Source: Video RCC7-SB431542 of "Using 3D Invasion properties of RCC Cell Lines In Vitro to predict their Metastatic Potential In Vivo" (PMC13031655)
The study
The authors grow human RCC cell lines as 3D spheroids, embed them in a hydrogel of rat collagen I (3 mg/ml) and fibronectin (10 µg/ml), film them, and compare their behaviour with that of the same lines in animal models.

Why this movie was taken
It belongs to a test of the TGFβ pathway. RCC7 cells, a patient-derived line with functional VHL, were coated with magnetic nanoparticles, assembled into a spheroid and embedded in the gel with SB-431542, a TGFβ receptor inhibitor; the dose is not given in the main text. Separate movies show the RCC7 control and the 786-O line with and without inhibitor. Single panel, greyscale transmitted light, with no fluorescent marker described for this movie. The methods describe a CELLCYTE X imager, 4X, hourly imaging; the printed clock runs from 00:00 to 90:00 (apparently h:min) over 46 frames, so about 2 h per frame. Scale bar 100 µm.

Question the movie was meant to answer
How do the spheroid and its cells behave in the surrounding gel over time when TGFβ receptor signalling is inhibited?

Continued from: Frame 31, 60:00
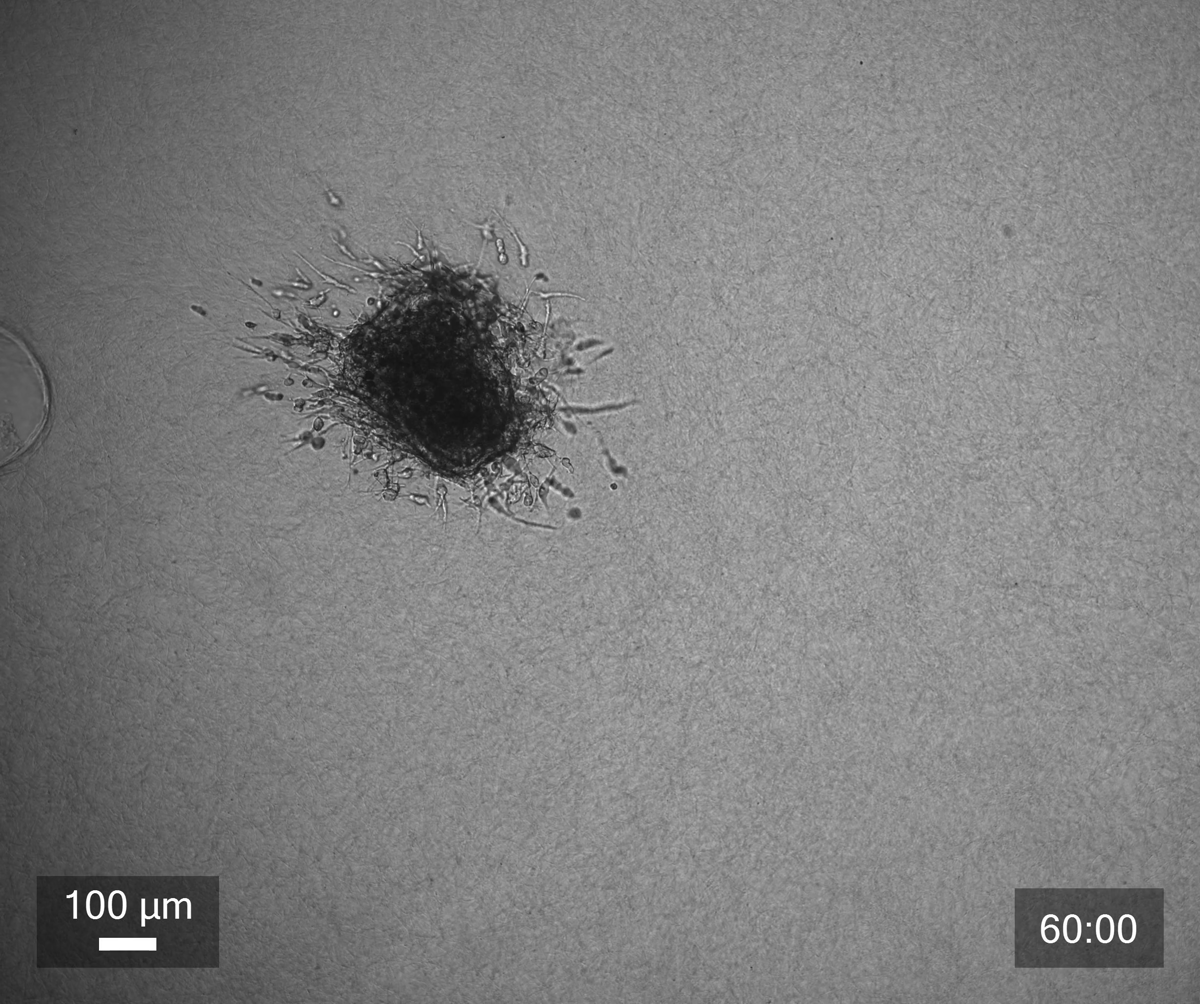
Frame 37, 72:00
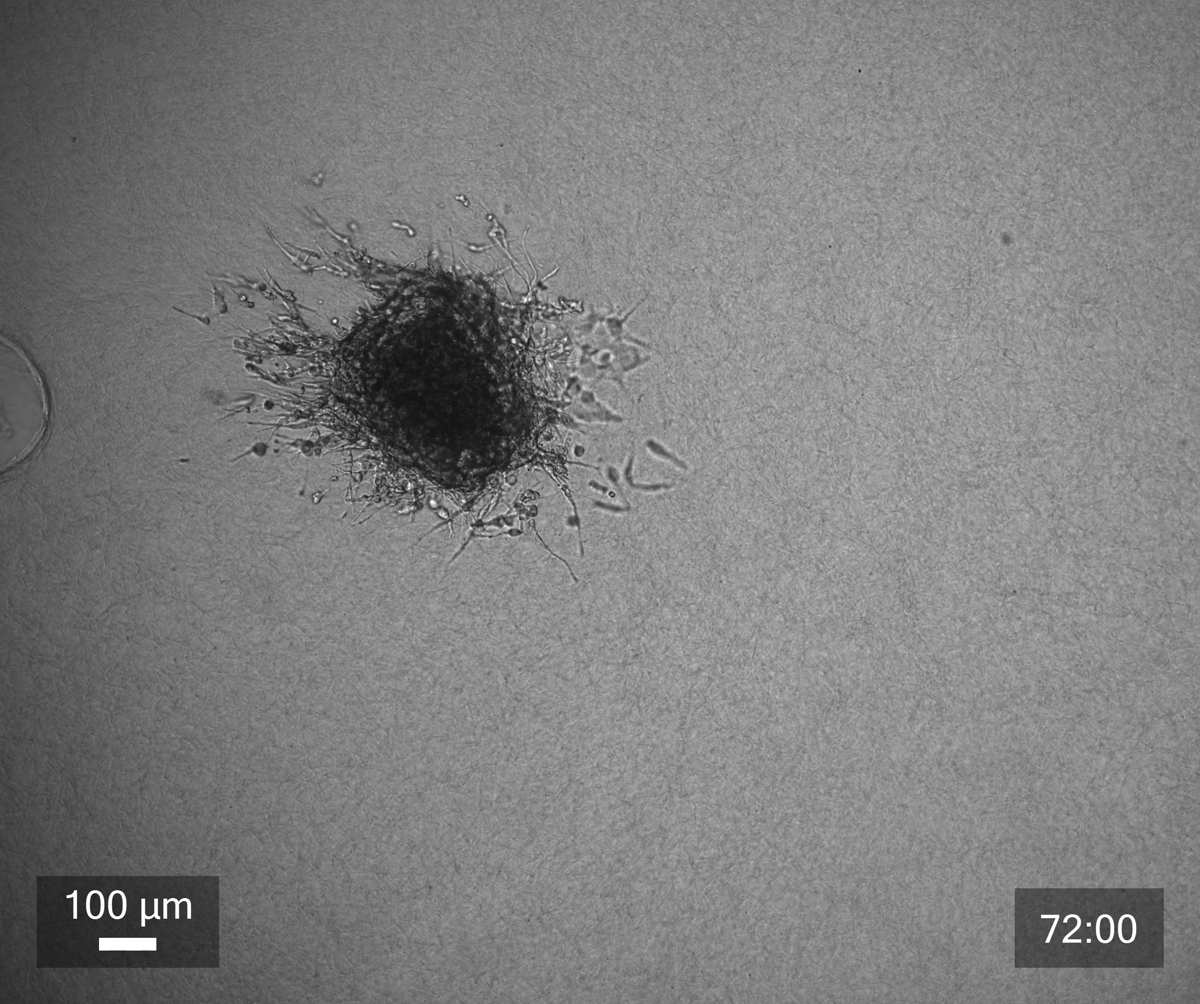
RCC7 cells now invade in several modes, so advance comes from new fronts more than from the first leader. On the fibre-facing flank, the leader's likely position hardly changes and a cell there re-extends a process by 70:00–72:00; its earlier 8 µm/h was a burst. Behind it, elongated cells line up along the collagen as loose files, probably guided by fibres or by tracks earlier cells opened.

On the opposite flank, cells spread from about 64:00 into broad, angular shapes that touch one another. They lie out of focus, so they may have met a stiffer, flatter surface such as the gel's base, where integrin adhesion favours lamellae over spindles. Nearby, toward the lower tip, one or two spindles become a group of four or five by 72:00, through arrivals or unseen divisions. The outermost lies about 90 µm beyond the earlier front.

Long processes also grow from the lower rim by 70:00–72:00, while the round cell there remains inert. The dense core keeps its size as the looser mass around it widens from about 332 to 365 µm in equivalent diameter: under inhibitor, cells leave and the edge spreads without dissolving the core.

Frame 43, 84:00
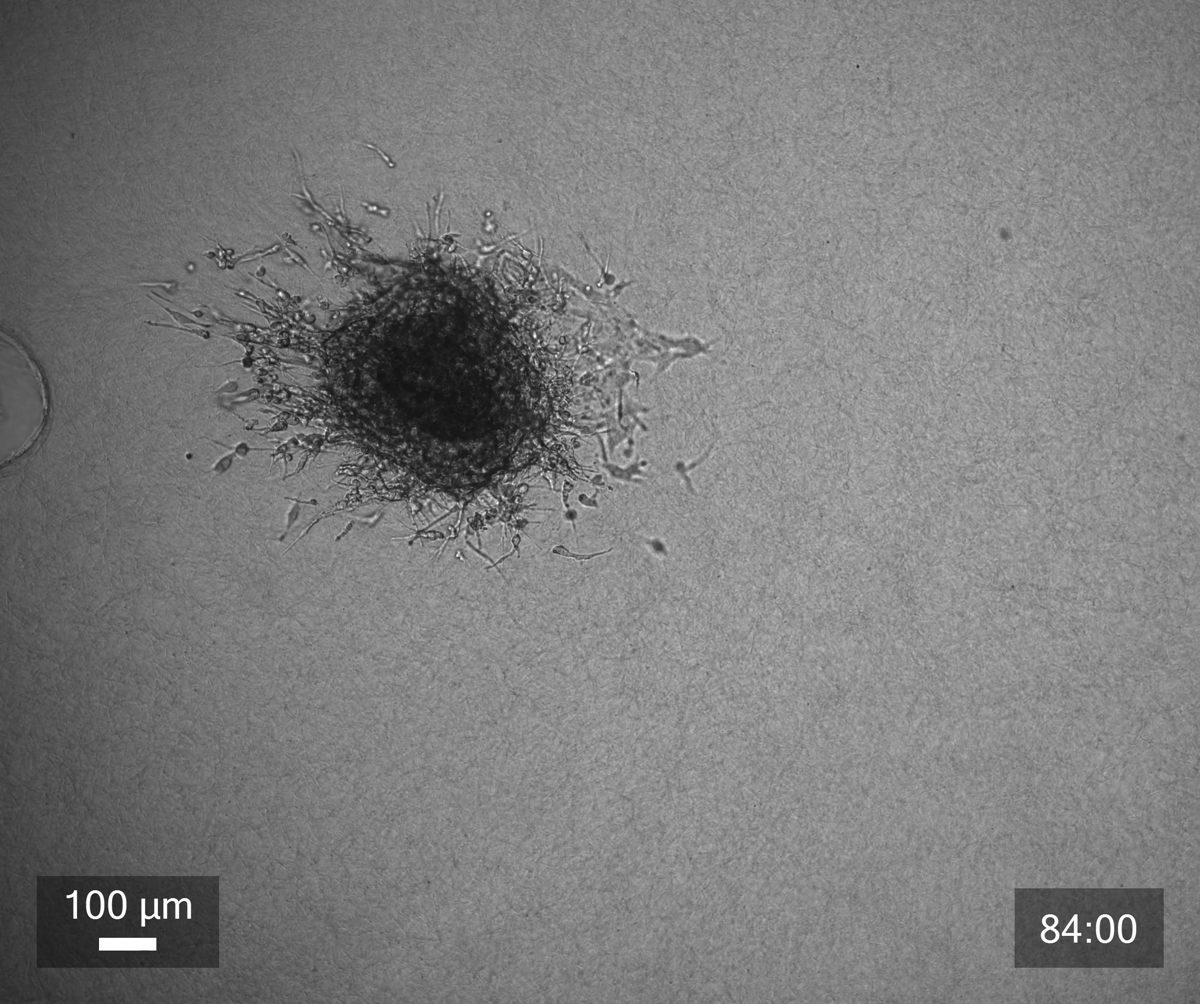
RCC7 cells keep building out the edge of the cohesive mass while sending out invaders: over these 12 h it widens by about 30 µm in equivalent diameter, as a more translucent mantle around a dark core of nearly constant size. Outer cells are probably spreading, or dividing, faster than they leave; nothing here shows the core itself loosening.

On the opposite flank, broad cells at the front become narrower, branched and linked into a strand whose tip advances about 100 µm, roughly 9 µm/h. This looks like leader–follower invasion with contacts partly kept. These cells stay thin and out of focus, so they may still be moving along a flatter surface. Toward the lower tip, the small group scatters instead: one compact cell drifts away and another keeps a long process.

Beyond the upper lobe, what is probably one spindle travels about 160 µm, near 13 µm/h. The fibre-facing front gains only about 50 µm. Long lower processes have shortened or gone, and one spindle lies free there. Under inhibitor, single and collective-like invasion coexist; only the control can show any slowing.

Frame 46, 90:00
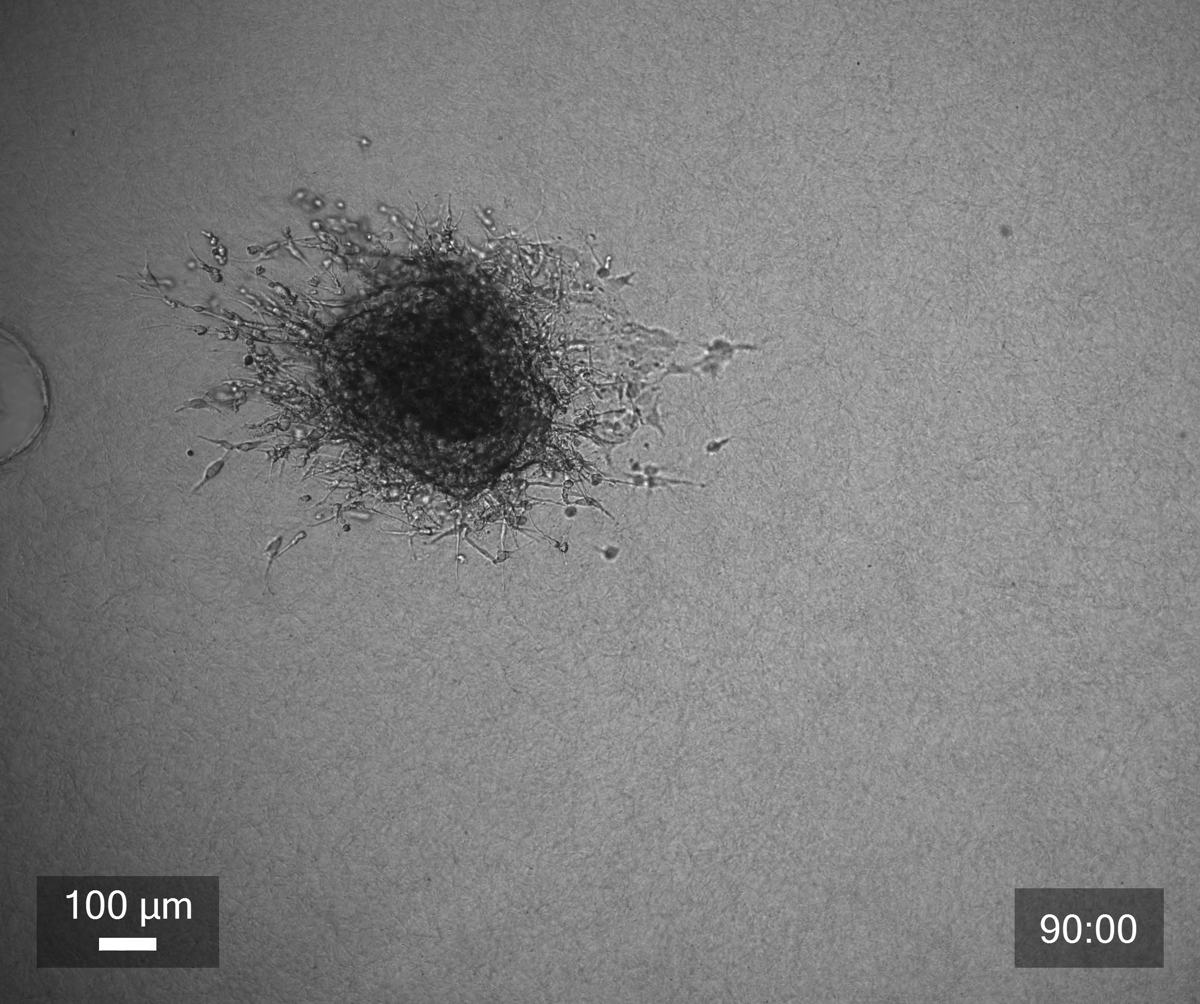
RCC7 cells are still invading at the last frame, but their movement is now clearly exploratory rather than steadily outward. On the opposite flank, the strand's leading cell body advances about 30–35 µm (near 5–6 µm/h) and extends a long front process, so the tip reaches much further than the body, with thin links still running to the cells behind. The fibre-facing front gains only about 40 µm.

Near the lower tip, one spindle moves outward while a compact cell returns roughly 80 µm toward the aggregate. Because gel specks stay nearly fixed over these hours, this is probably active migration without a strong outward cue. Beyond the upper lobe, the fast spindle shortens and rounds by 88:00, and the long process nearby gives way to rounded cells by 90:00, fitting lost adhesion or retraction.

The outer mass is still widening, by about 10–20 µm in 6 h, around a persistent dark core. Since 12:00 the surrounding gel has also crept about 5 µm toward the aggregate, probably because its cells pull on collagen through integrins and actomyosin. If ALK5 is blocked, release, motility and some matrix traction do not require it; any slowing needs the control.

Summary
RCC7 cells balance cadherin-type cohesion against integrin grip and actomyosin pulling on collagen and fibronectin; these molecules are inferred, not labelled. At 00:00 they form a compact, bent aggregate, whose rim smooths by 04:00. By 12:00, spindle-like extensions invade from both flanks, one along prealigned fibres. Single cells detach from about 14:00 to 24:00. From 28:00, some freed cells round up and pause while others travel on, so individuals advance in bursts of roughly 8–13 µm/h. By 48:00, outgrowth or rearrangement, not shrinkage, has largely filled the bend, and most of the rim is producing invaders.

By 72:00, invasion is mixed: files of cells follow the fibre stream, others spread into touching, angular shapes, and some scatter singly. The cohesive mass widens throughout, most clearly after 48:00, from about 306 to 416 µm in equivalent diameter at 90:00, as a translucent mantle around a dark core that persists. Cells or their processes then reach roughly 300–370 µm beyond its flanks. The surrounding gel creeps about 5 µm inward from 12:00 to 90:00, probably under cell traction. The aggregate stays in place; only its cells disperse.

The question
With SB-431542 present, RCC7 cells still protrude, detach and invade the gel, while a large cohesive mass persists and does not migrate as a whole. Protrusions at 12:00, free cells by 24:00, release around most of the rim at 48:00, and mixed single and strand-like invasion at 72:00–90:00 show this.

The study's RCC7 control behaves differently. Its cells first extend at about 20:00–24:00, then advance mainly as broad, connected sheets and strands. By 90:00 they cover at least 0.85 mm², against about 0.5 mm² here, and draw the gel inward roughly three times as far. The inhibitor may therefore limit spreading and traction and favour single cells and short files, without blocking invasion. TGFβ does raise invasion of other clear cell RCC lines through Matrigel [PMC5094972]. The earlier start here is not clearly a drug effect, because another RCC7 movie, not listed as treated, shows protrusions by 06:00 and free cells by about 10:00. Nor is the mode secure: the control sheets look flat, as if on the gel's base, so spheroid depth may decide it. In mammary cells carrying Twist1, blocking the type I receptor instead switched invasion from single to collective [PMC5058688], and inhibited 786-O cells in this study still spread as sheets. One spheroid per condition cannot show variability, and no frame shows that ALK5 was blocked.

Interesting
1. The cohesive mass more than doubles in projected area while shedding cells. Division probably replaces leavers, but spreading or flattening could enlarge it too (moderate confidence in growth). Nuclear-labelled 3D imaging with EdU, with and without a proliferation blocker, would separate these.

2. Freed cells pause as compact bodies for hours, and some then extend again. This could be adhesion turnover or switching between mesenchymal and rounded states; division may explain some cases. I am fairly sure of the shape cycling, less of its cause. Imaging F-actin, paxillin and a nuclear marker every few minutes, with ROCK or integrin inhibition, would test it.

3. By 90:00, cells or processes reach about 300–370 µm beyond both flanks but only about 115 µm directly below. Aligned fibres or gel strain, partly from the early bubble, may guide them; spheroid shape or depth could mislead (low to moderate confidence). Reflection imaging in bubble-free gels with random or deliberately aligned collagen, with spheroids held at a fixed height above the base, would test this and the control contrast.

